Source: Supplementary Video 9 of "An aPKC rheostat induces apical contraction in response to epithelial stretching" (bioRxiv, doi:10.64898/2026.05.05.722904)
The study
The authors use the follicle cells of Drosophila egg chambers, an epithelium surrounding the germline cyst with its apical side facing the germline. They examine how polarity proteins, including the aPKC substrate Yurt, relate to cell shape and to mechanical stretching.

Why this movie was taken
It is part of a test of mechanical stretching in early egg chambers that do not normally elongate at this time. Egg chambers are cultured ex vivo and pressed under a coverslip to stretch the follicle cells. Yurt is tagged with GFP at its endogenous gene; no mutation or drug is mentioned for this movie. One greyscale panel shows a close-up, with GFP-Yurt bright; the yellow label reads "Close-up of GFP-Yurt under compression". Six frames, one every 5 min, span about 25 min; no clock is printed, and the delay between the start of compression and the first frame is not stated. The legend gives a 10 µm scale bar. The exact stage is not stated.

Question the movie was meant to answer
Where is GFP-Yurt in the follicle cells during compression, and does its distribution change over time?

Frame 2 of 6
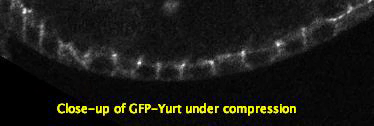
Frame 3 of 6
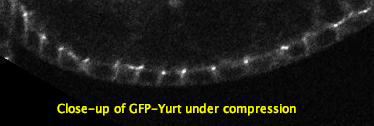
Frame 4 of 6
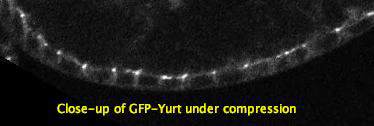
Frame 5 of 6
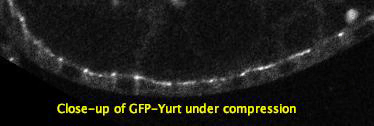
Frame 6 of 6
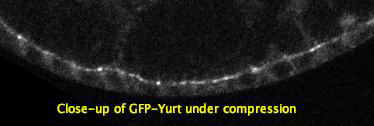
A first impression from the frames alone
Apical Yurt line appears in a late step within about 10 min, after little net apical gain earlier. Seen: the middle of the layer is dominated by compact corner spots in frame 3. Short bars appear in frame 4, most of the apical surface is lined in frame 5, and the line is more even but not brighter overall in frame 6. Known from the background: Yurt is an aPKC substrate; other work shows aPKC limits Yurt apically. Inference: sustained deformation may pass a threshold, after which apical binding increases in many cells together. A tilted or shifted section could exaggerate the lateral loss, but would less easily create a thin line across many cells.

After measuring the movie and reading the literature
Yurt spreads from cell corners across apical surface
In one squeezed fly egg chamber, the protein Yurt fills in the inner-facing surface of 7 of 8 followed cells, mostly within the last 10 minutes, as the authors already report; whether a stretch threshold causes this was not tested.

Follicle cells wrap the fly germline with their apical side inward. The kinase aPKC normally keeps Yurt off that side. The first reader saw Yurt stay at cell corners early in compression and then line the apical surface in a late step, and inferred a strain threshold.

What cannot be tested comes first. The movie has no aPKC readout, no strain out of the plane and no uncompressed time-lapse, so a threshold and its cause remain untested. A sharp step with apical brightening repeats in 0 of 2 other compression movies.

The late gain itself is real in this clip. Median apical signal was 57, 54, 58, 64, 93 and 92 over six frames, and the frame 4 to 5 rise exceeds bootstrap error. In eight cells matched by their junctions, 7 of 8 carry more signal between corners in frame 5 than in frame 3, while only 4 of 8 had gained between frames 1 and 3. Late gains exceed early gains (p=0.03), which supports the reader's 10-min window. Synchrony is not supported: the largest gain falls at frame 3 in one cell, frame 4 in two and frame 5 in five, not beyond chance (p=0.11). One cell rose and faded; one began filled and dropped.

Several measurements cut against a clean reading. Lateral septum contrast halves, with its largest fall at the same frames as the rise, so a shifted section may sharpen the change. Corner peaks do not brighten beforehand (3 of 9 above frame 1), so this clip does not show accumulation at junctions, perhaps because it starts about 5 min in. In-plane width of the eight-cell span is constant, 231 to 229 px.

In S7 apical signal rises gradually, median 60 to 99, better fitted by a line than a step. In S8 apical signal falls, and the ratio rises a little only because lateral signal falls faster. The method does detect the strong inhibitor response in S1 (52 to 124).

The source already reports this sequence, in text, legends and Fig. 6F, which shows this field. Its Discussion proposes a threshold, with aPKC as switch and rheostat. Figs 2, 7 and S1 were also checked. Earlier work showed that losing aPKC activity makes Yurt apical in these cells, without stretch in the passages read (PMC8282337).

Seen: late, staggered apical gain in 7 of 8 cells of one section. Inferred: lower aPKC activity. Untested: a strain threshold. The finding is ordinary for this paper; only the per-cell timing is extra, and it is thin.

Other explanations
(1) Focus or section change sharpens the late rise. For: septum contrast halves, 44 -> 23, largest drop at frame 4->5, the same interval as the rise; frame 6 cannot be matched. Against: thin continuous line with junctions still in place; cells with more blur did not gain more at 4->5 (r=+0.55 between gain and contrast change; -0.35 over 3->5; n=8, inconclusive). Contributes: 0.4; whole effect: 0.1.
(2) Threshold in sustained strain. For: delay at constant in-plane width, late-over-early p=0.03; the authors propose an aPKC threshold. Against: S7 better fitted by a line; strain unmeasured; onsets differ. About 0.2. S8 ratios fit a step better than a line (RSS 0.42 vs 0.59; 0.65 vs 1.36), but small and amid falling apical signal.
(3) Time in culture or light rather than stretch. For: no uncompressed time-lapse. Against: S8 under like treatment gains no apical brightness, which equally weakens compression as sufficient; untreated still images (Fig. S1) show corner and lateral Yurt without a continuous apical line in most cells, but are not a time course. About 0.15.
(4) Bleaching or scaling: exterior and lateral mean stay level. Under 0.03.

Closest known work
Nearest: the source preprint 10.64898/2026.05.05.722904 (opened): same movie, same sequence, same threshold idea. Left as new: only per-cell timing (8 cells, one chamber) and the lack of visible corner brightening before spreading. PMC8282337 (passages opened): aPKC inhibitor for 2 h or aPKC knockdown makes Yurt apical in follicle cells, with Crumbs involved; fixed tissue, and no stretch or time course in the passages read. PMC2885938 (search result only, not opened): aPKC excludes Bazooka from the apical domain; other substrate.

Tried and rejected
Brightest-pixel edge tracing jumped to septa and granules; replaced. The first S7/S8 tracing failed in S7 frames 12-13 and S8 late frames; redone with a path held near the previous frame's, same conclusions for S7. A synchronous step: 5 of 8 cells share one interval, not beyond chance. My earlier count of two cells following in frame 5 was too low; four gain at least 25 units there. Corner brightening as a first phase: not found in this clip, though frame 1 may be too late to show it. Searches (16-18, 26, 27) gave no earlier stretch-induced Yurt report.

